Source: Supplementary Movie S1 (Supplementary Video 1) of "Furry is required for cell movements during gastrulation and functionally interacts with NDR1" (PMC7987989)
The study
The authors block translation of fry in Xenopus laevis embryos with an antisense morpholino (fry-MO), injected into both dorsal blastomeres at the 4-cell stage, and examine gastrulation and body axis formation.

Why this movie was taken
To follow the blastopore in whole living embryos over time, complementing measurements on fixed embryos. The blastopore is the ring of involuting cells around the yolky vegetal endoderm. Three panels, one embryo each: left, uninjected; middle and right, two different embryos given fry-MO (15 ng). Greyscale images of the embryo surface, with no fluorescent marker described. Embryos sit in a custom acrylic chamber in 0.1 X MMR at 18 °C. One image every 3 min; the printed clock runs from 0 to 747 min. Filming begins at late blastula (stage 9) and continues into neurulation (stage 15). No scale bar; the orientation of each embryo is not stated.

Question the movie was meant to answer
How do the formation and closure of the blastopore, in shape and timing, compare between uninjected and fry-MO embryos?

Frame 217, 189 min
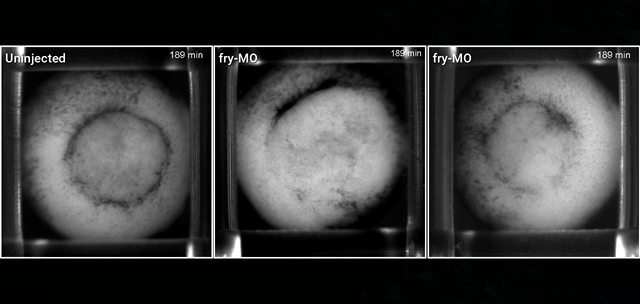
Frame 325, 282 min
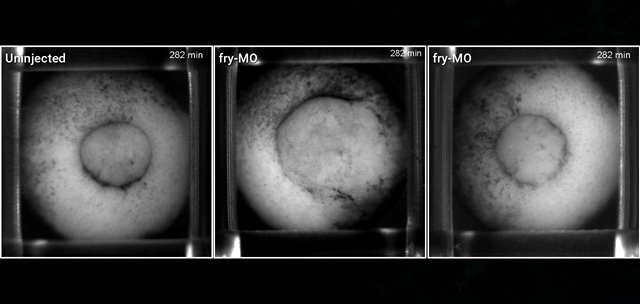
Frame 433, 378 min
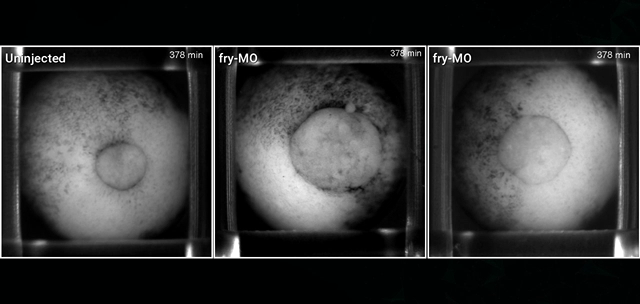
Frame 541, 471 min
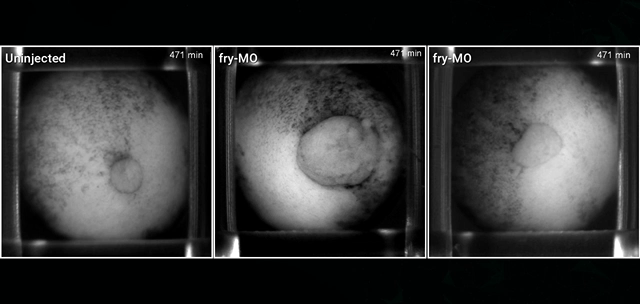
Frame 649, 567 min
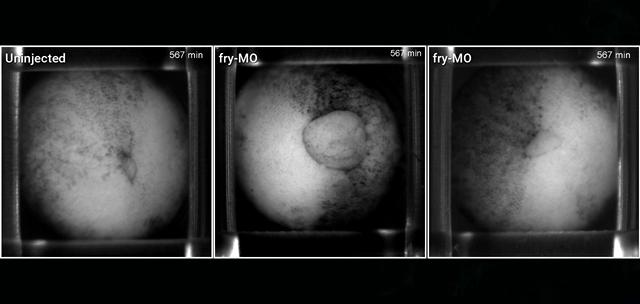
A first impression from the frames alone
Blastopore closure stalls for about two hours and then resumes. Seen: the ring narrows until about 270 min, holds or widens slightly until about 360 min, and closes steadily again from about 393 min. Over the same interval the control closes without a break. During the stall the rim loses its dark pigment and becomes a faint, smooth outline, and the dark spots on the yolk fade. Inference: an early closing mechanism (bottle cells, first involution, convergent thickening) may have run out before a later, delayed one (convergent extension of involuted mesoderm) took over. Furry loss could open a gap between two phases that normally overlap. The slight slip back of the probable dorsal lip could mean that outward tension briefly matched or exceeded ring tension.

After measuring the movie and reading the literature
Gastrula opening stops closing, then resumes
In one of the two frog embryos lacking Furry that were filmed whole, the ring around the yolk stops narrowing for about 90 minutes and widens by about 5%, while surface tissue keeps moving up to its edge, and then it closes again; the cause is untested.

The blastopore closes as a ring of mesoderm shortens around the yolk while tissue rolls in over its lip. In the right-hand embryo, one of two fry morphants filmed, that ring really stops. Two related tracings agree: the opening falls to 3787 px2 at 290 min, rises to 4002 at 340, then falls to 1162 by 500. The single control shrinks throughout. Spherical correction, fixed chamber walls and steady texture outside the lip argue against tilt, drift or defocus. Non-closure lasts about 90 minutes, less than claimed.

The tests the mechanism needs cannot be run here: no tension, no deep cells, no control-morpholino movie. What surface flow shows is narrower. During the halt tissue still moves toward the lip at half its earlier speed. Its speed relative to the lip is no lower than before (0.108 against 0.085 px/min) and is positive in 8 of 8 sectors. The visible yolk expands and the lip shifts out with it, most at and beside the original dorsal arc. This suggests that rolling-in continues, but speed falls close to the lip, as crowding would give, and the paper reports bunching there (Fig. 4f). Involution during the halt is therefore unproven.

A temporary gap in ring tension is my leading explanation, at about 45%. Shook and colleagues argue that cells leaving convergent thickening but unable to perform convergent extension supply neither force, and report stalled closure after blocking Wnt11 signalling. The source paper shows defective extension in fry morphants. Exhausted bottle cells are unlikely: the control's rim fades over the same interval without stalling. Yolk pushing outward and individual variation remain open.

One of my own readings failed. The restart looked ventrolateral-led in the camera view (23.0 against 12.8 px of lip movement). Relative to the drifting yolk it is 18.6 against 17.2, nearly symmetric, and the bias reverses with time. Which tissue restarts closure cannot be told; the result neither supports nor excludes the reader's dorsal extension.

Repetition is weak. The middle morphant shows no clean plateau. The light-sheet morphant's dorsal lip halts after 117 min, but its tissue stops too and filming ends before any restart. In Fig. S4, h is arrested without recovery and g shows no arrest.

The paper reports delay and concentric closure. Its stills of this embryo jump from 255 to 480 min, straddling the halt, and its fixed-embryo plot is plateau-like only as a group average. This is a well-measured event in one embryo, and a new case of a known kind of stall. What is left as new is the restart and the slight re-widening while tissue still flows in.

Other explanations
1. Outward push of yolk, with or without weaker ring tension, about 25%. For: yolk dilates at about the lip's rate; the paper reports yolk-plug extrusion in 25%. Against: incoming flow also halves. 
2. Individual variation or non-specific morpholino effect, about 20%. Not excluded: 1 of 2 morphants, no St-MO movie. FD+LZ rescue in fixed embryos speaks for specificity of the delay, not of the plateau.
3. Bottle cells running out (reader), about 5%. Against: the control loses rim pigment over the same time without stalling; bottle-cell removal is reported not to alter closure rate (PMC9064293).
4. Tilt, focus or magnification, about 5%; checks in checks go against it.
5. Uniform delay, under 5%: area keeps up with the control to about 270 min, and delay cannot make area rise.
6. Global disturbance: unlikely, since control and middle embryo do not halt, if filmed together (not stated).
SEPARATE RIVAL for the surface flow: crowding or compaction at the lip instead of involution. For: speed falls toward the lip, and the paper's Fig. 4f reports bunching within 65 um. Against: about 15 px of inward flow in 270-390 min with about -1 px mean lip change. Flow smoothing also blurs the lip. Not resolved.

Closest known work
Nearest: PMC9064293 (Shook 2022, opened in parts). Same: blocking PCP with dnWnt11 leaves closure 'slowed or completely stalled' in normal but only slightly delayed in ventralized embryos, with area over time from movies (n = 4), explained by loss of CT without working CE. Differs: not fry; no restart, re-widening or continued surface inflow in passages read. I could not see its Fig. 7C or Video 23, which may contain such traces. Left as new: a restart after about 90 min, and slight re-widening with continuing inflow, in one fry morphant.
PMC5896886 (Shook 2018, opened in parts): force plateau and second rise in wild-type explants, ascribed to ventrolateral strain; later stage, explants.
PMC7987989 (source, opened): delay.
PMC12715262 (Sox8), PMC526375 (XCEP2), PMC4536202 (Pkdcc), opened in parts: delayed or impaired closure; no halt and restart found.
PMC10182286 (blastopore gating): abstract only; later fluid release.

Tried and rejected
Withdrawn after a new test: ventrolateral-led restart (22-px differences in camera view shrink to 17.2 vs 18.6 px relative to yolk). Also rejected or dropped: tilt, drift, focus and duplicate frames as cause; pigment loss as a stall-specific sign; a plateau in the middle embryo, where the rise at 480-498 min is the trace moving to another right edge; embryo-outline shape change at 390-410 min, because the left edge is dark. A seed jump at 270 min in the first trace is removed by the second detector. S2 tissue speeds jitter because the movie repeats images, so only the trend is used. Searches in checks found no halt-and-restart paper.

